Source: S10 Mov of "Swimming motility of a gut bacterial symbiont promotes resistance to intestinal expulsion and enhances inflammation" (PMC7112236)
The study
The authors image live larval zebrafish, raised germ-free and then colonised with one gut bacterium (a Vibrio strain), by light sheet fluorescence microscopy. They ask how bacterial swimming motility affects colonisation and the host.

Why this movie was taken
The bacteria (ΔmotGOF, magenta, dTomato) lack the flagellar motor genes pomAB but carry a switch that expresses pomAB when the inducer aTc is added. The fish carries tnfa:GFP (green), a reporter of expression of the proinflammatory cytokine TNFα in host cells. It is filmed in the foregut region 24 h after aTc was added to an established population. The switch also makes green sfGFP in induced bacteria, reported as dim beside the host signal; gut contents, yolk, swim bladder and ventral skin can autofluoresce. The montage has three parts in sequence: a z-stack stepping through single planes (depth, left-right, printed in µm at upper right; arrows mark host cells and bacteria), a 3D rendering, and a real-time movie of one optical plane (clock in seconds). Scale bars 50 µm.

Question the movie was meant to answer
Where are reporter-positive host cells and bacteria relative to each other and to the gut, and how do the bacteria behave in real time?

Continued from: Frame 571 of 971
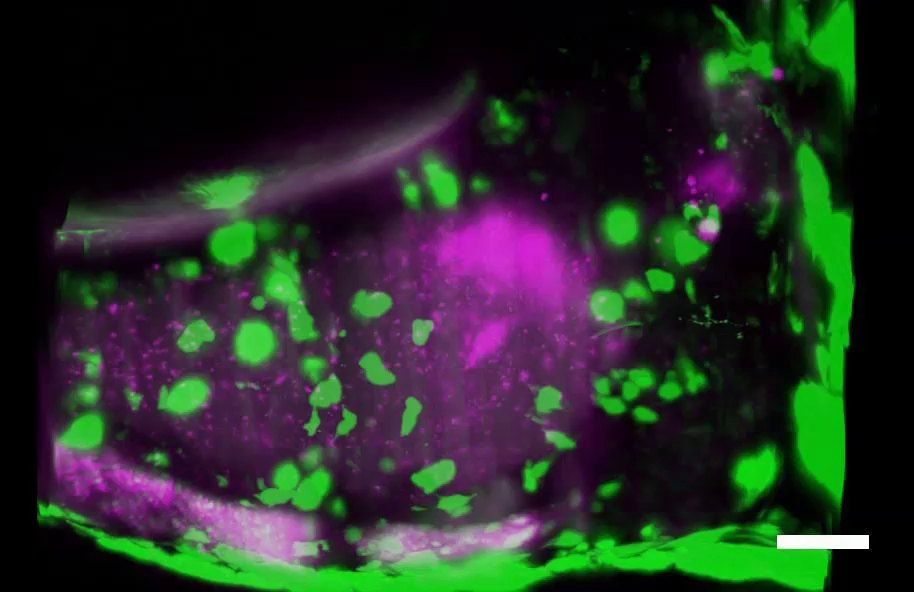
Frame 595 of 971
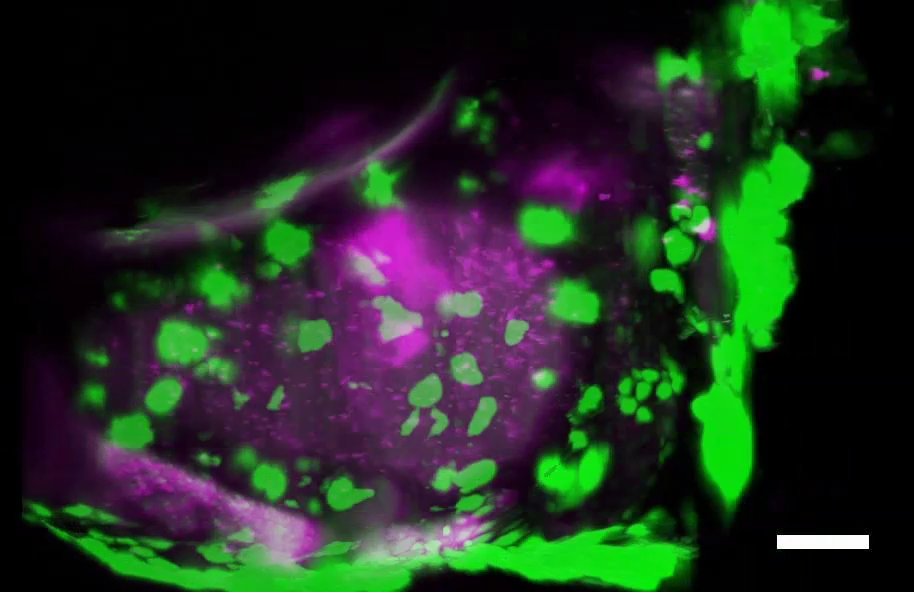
The tnfa-expressing cells and bacteria keep their separate places around the foregut as the rendering turns obliquely; nothing here is migration or swimming. The dTomato haze slides posteriorly across several reporter-positive cells, which whiten only where it overlaps them, again arguing against engulfed bacteria there. This exposes many bacterial puncta in the rounded anterior lumen, with a nearly puncta-free gap between them and the anteroventral cluster. That cluster compacts but holds together, so it probably forms a thin patch of neighbouring cells outside the gut.

The mixed-signal spot stays with its small reporter-positive cell, but its dTomato part now projects past the cell's edge. Material attached to or beside the cell therefore becomes as plausible as uptake. The more diffuse dTomato body moves about 70 µm away from them, confirming a different depth.

The fine branched process and the thin fibre converge on the anterior sheet, supporting a superficial position, perhaps in skin.

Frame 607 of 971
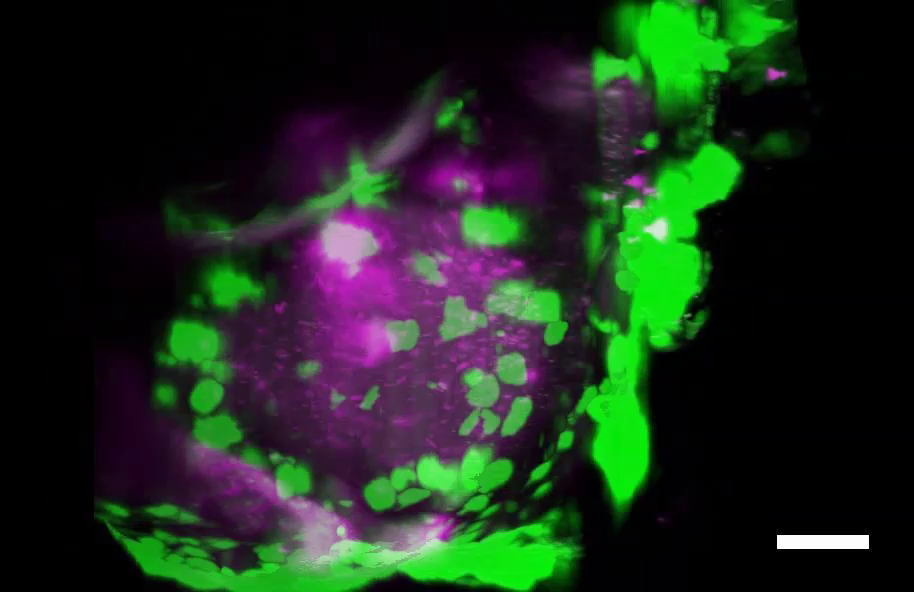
The tnfa-expressing cells again line up along the outer edge of the bacteria-filled foregut, because the rendering is turning toward end-on; neither migration nor swimming can be read from this. A group that overlay the mid-lumen slides toward its anterior side, while others gather along its ventral edge. The anteroventral cluster narrows until it meets the anterior sheet in projection and, with a string of tapered cells, traces an arc outside the bacterial puncta. This supports a thin layer of cells around the gut, perhaps in its wall or the adjacent tissue.

A rounded reporter-positive cell beneath the swim bladder whitens only as the dTomato haze slides across it, so that mixed signal is overlap. The small anterior mixed-signal spot turns fully white as it crosses the sheet. My reading of a cell with mixed contents is therefore weakened, as this may be a dTomato-only object, though it still travels with nearby cells and puncta. Bacterial puncta lengthen again with the turn, consistent with depth blur.

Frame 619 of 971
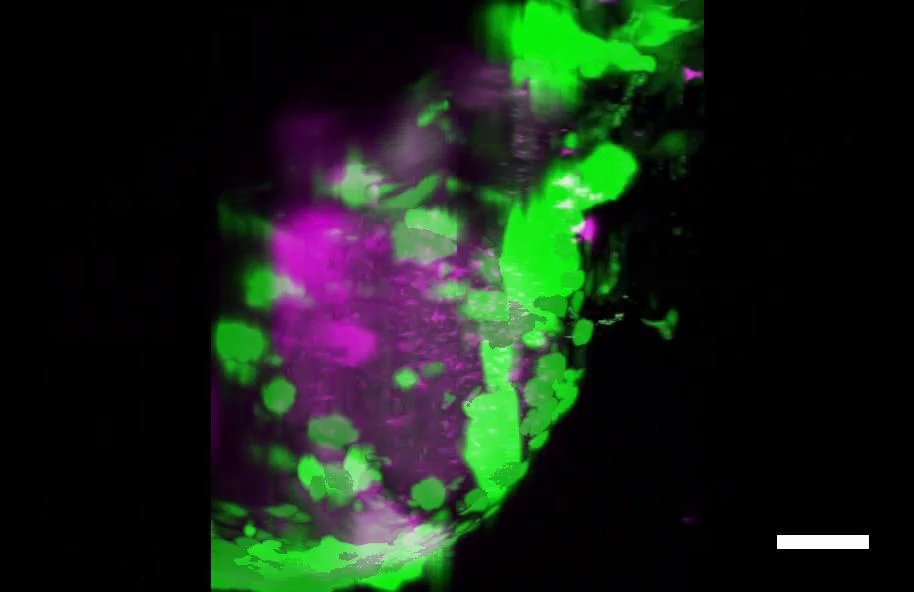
The tnfa-expressing cells again outline one flank of the foregut, with bacteria mostly inward of them, as the rendering turns almost end-on, now seen from the head end; the shifts are still parallax. The anteroventral cluster passes from one side of the anterior sheet to the other and packs along the outer curve, so it lies at a different depth from the sheet and probably in tissue bordering the gut. Its tight packing partly reflects cells lining up along the line of sight.

The small anterior spot now protrudes beyond the sheet and carries only dTomato-channel signal there, while nearby puncta whiten as they cross the sheet. Most of the spot therefore lies outside its reporter-positive neighbours, so it cannot be read as a cell filled with bacteria. It did touch one of them in single planes of the stack, so contact, adhesion or partial uptake of bacterial or autofluorescent material all remain possible. The rounded cell beneath the swim bladder loses its whitening as the haze slides off it.

The branched cell reappears about 40 µm outside this flank, again suggesting skin or fin.

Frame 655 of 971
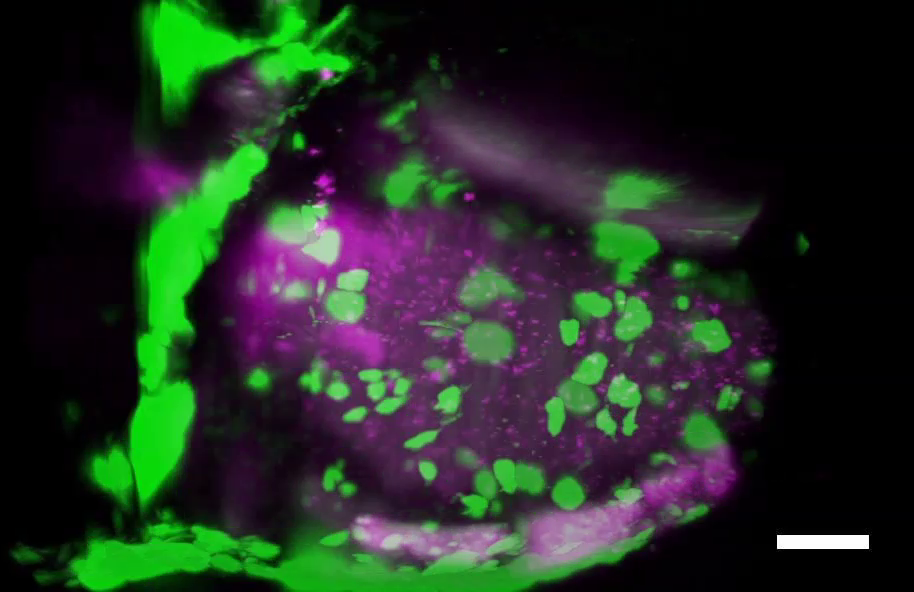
The dense edge of tnfa-expressing cells opens again into separate cells and small groups spread over the foregut's flank, so crowding seen end-on came largely from cells lined up in depth. The rendering is turning back to a side view; neither migration nor swimming can be read from it. Small elongated cells, about 10–15 µm long, fan out anteroventrally, apart from a more posterior group of rounder ones. This patchiness fits individual immune cells better than a uniformly responding epithelium.

The anterior GFP-channel sheet whitens only while crossing the dTomato haze, then ends up anterior to the lumen across a dark gap of roughly 25 µm, so it is probably not gut wall. Bacterial streaks shorten into puncta scattered through the lumen, again fitting depth blur.

The small anterior dTomato spot stays beside two small reporter-positive cells throughout. That makes true proximity likelier than my last note allowed, but does not show uptake.

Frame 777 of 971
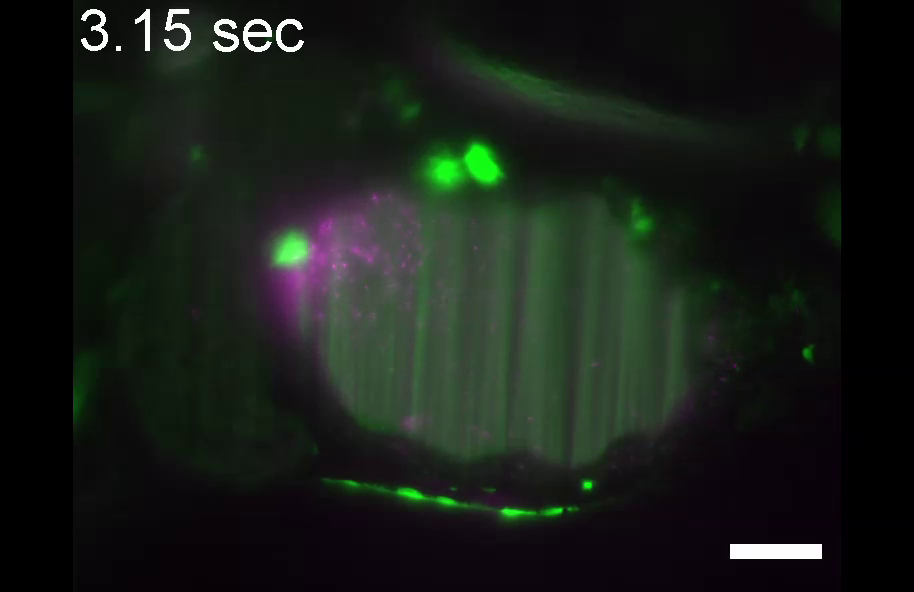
The bacteria are now in real time in a single plane, and they swim: in the anterior-dorsal lumen the pattern of dTomato puncta is largely remade within about 0.1 s, while the neighbouring tnfa-expressing cells and the texture of the gut contents barely shift. Those that can be followed for a quarter of a second or more travel at about 20–55 µm/s in different directions at the same moment, which flow of the contents would not produce. Other work reports Vibrio swimming at about 34 µm/s in the larval gut (PMC13229379), and non-motile Δmot aggregates in the paper's companion movie keep their pattern from frame to frame, so these bacteria behave as expected if aTc restored the motor.

A dense dTomato mass just posterior to the anterior host cell fades steadily over 3 s and the resolved puncta become fewer, probably because bacteria disperse or leave the plane. The smooth haze ventral to that cell keeps its brightness, so dTomato bleaching is not the main cause. Meanwhile the glowing lumen's narrow posterior end draws back about 40 µm, mostly after 1.95 s, while its anterior edge barely moves. A gut contraction probably squeezes or tilts this end out of the plane. Host reporter cells remain at the lumen's border, with no visible uptake of bacteria.

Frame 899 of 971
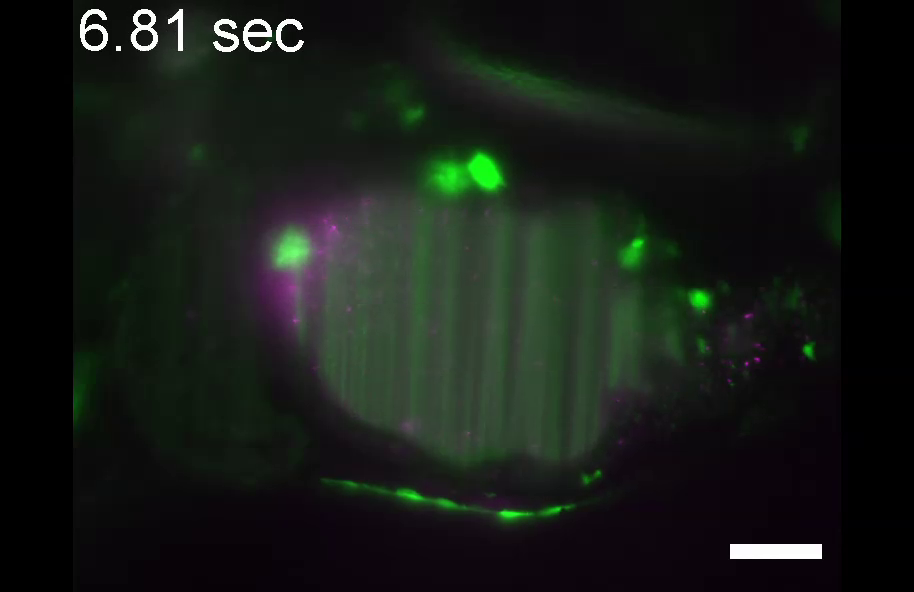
The gut moves at its narrow posterior end, carrying tnfa-expressing cells through a plane that otherwise holds steady. Two reporter-positive cells just beyond the glowing lumen are faint at 3.75 s, sharp by 4.95 s and then nearly still. GFP cannot build up in about a second, so these cells were already positive and moved into focus. Over the same period the lumen's posterior edge draws back and develops a notch ventrally, while the anterior edge and anterior host cell barely shift. A local gut contraction, as I proposed, remains the likeliest cause.

Bacteria keep swimming in the anterior-dorsal lumen, some at about 15–50 µm/s in different directions, then become sparse by 6.81 s. The dTomato haze beside them keeps its brightness, so the thinning reflects bacteria leaving the plane or dispersing rather than bleaching. Meanwhile sharp dTomato puncta appear posterior to the glow at 6.21–6.81 s, roughly 25–50 µm past the newly focused cell. The lumen therefore probably continues there, with the glow marking its contents rather than its full extent. These posterior bacteria mostly hold their places from moment to moment and drift only a few micrometres per second, so gut motion rather than swimming probably brought them into view.

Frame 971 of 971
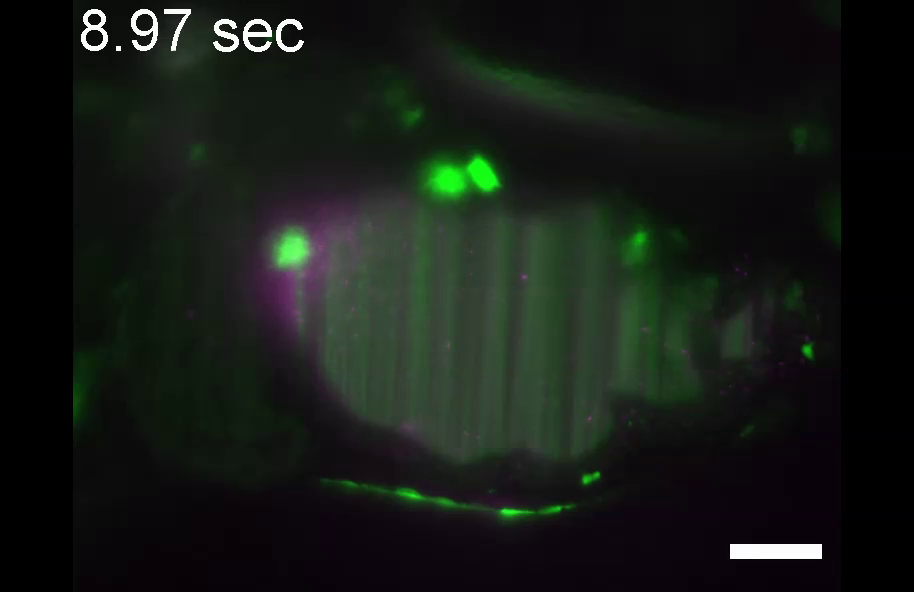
The posterior foregut reverses its earlier movement, as expected if a local contraction relaxes or a peristaltic wave passes. Glowing contents spread back posteriorly, by about 30 µm along their ventral edge. From about 7.5 s a separate glowing patch is distinct where bacterial puncta had been, supporting my view that the lumen continues there. The more posterior of the two tnfa-expressing cells that had come into focus dims and blurs from 7.17 s and is almost lost by 8.97 s. It is leaving the plane as the tissue shifts, since GFP would not disappear this fast, and the anterior and dorsal host cells hold still.

In the anterior-dorsal lumen bacteria stay sparse, well below their number at the start of the real-time film. A small group flares beside the anterior host cell at about 8.2–8.3 s and fades again within about 0.2 s, as a few bacteria crossing the plane would; it is not a recovery of the population. The neighbouring dTomato haze stays as bright as before, so bleaching does not explain the scarcity, and with the gut wall there nearly still the brief flare fits swimming through the plane. No uptake by host cells is visible.

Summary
The larval foregut keeps its swimming Vibrio mostly inside the lumen while host cells expressing tnfa occupy tissue around it. In other work, Vibrio in this gut is planktonic and motile, and raises the number of tnfa-expressing cells, some of them macrophages (PMC11708011). Through the stack (0–352 µm), reporter-positive cells appeared from about 24–30 µm. Bacterial puncta filled the lumen from about 84–92 µm to 210 µm and were gone by 250 µm, while tnfa-positive cells continued into the far flank. The turning rendering separated many host cells that seemed to lie among bacteria from the lumen, leaving dozens of individual cells and small groups over the gut's flanks.

In real time (up to 8.97 s), anterior-dorsal bacteria rearranged within about 0.1 s; those that could be followed moved at about 15–55 µm/s in different directions. They thinned steadily to a sparse population by about 7 s, with only a brief flare near 8.25 s. The posterior gut drew back after about 1.95 s and partly returned from about 7.5 s, probably a contraction and relaxation. Changes through the stack and rendering reflect depth and viewing angle, not changing expression.

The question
The movie answers most of this. It shows location fairly clearly: bacteria are mostly dispersed puncta within the lumen, with a probable dense crowd in its anterior-dorsal part, while rounded, lobed or elongated tnfa-positive cells mostly surround it (120–210 µm, by frame 309; rendering, frames 457–655). The gut wall is unlabelled, so cells within the epithelium cannot be separated from cells just outside it. One compact dTomato body and a few puncta anterior to the lumen touch tnfa-positive cells in single planes (60–80 µm), which allows uptake but does not establish it. Behaviour is also fairly clear: many anterior-dorsal bacteria swim (frames 673–899), at speeds matching published Vibrio in unfed larvae (34 µm/s, PMC13229379) and unlike the near-static Δmot aggregates of a companion movie, while puncta in the mid-lumen and posterior gut mostly drift slowly. With no uninduced or germ-free fish here, the movie cannot show that restored motility caused either tnfa expression or this distribution.

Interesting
1. The posterior foregut drew back and partly returned within about 9 s, carrying tnfa-positive cells through the plane. Peristalsis may therefore move host cells and lumen contents together. I am fairly confident of tissue movement, less of its cause; in other fish contractions recur about twice a minute (PMC11708011), so a longer film should show repeats. Fast volumetric imaging with a labelled gut wall, with and without blocked contractions, would separate contraction from drift.

2. A dTomato body about 10 µm across and a row of puncta meet two tnfa-positive cells anterior to the lumen, and small, elongated reporter-positive cells cluster anteroventrally, apart from rounder ones. The contact and the cluster are convincing; their meaning is a guess. In other work under half of the discrete tnfa-positive gut cells, about 8 of 18 per fish, carried a macrophage marker (PMC11708011), so the population is probably mixed. Crossing tnfa:GFP with macrophage, neutrophil and epithelial reporters, and comparing germ-free fish, would test identity and uptake.

3. The dTomato haze in the anterior-dorsal lumen carries almost no GFP-channel signal, unlike the autofluorescent contents, and bacteria resolve at its edge. A wild-type companion movie shows a motile mass too dense to resolve in the same place, so restored swimmers probably gather there. Imaging fish with unlabelled bacteria under the same settings, then high-resolution imaging of the region, would confirm it.

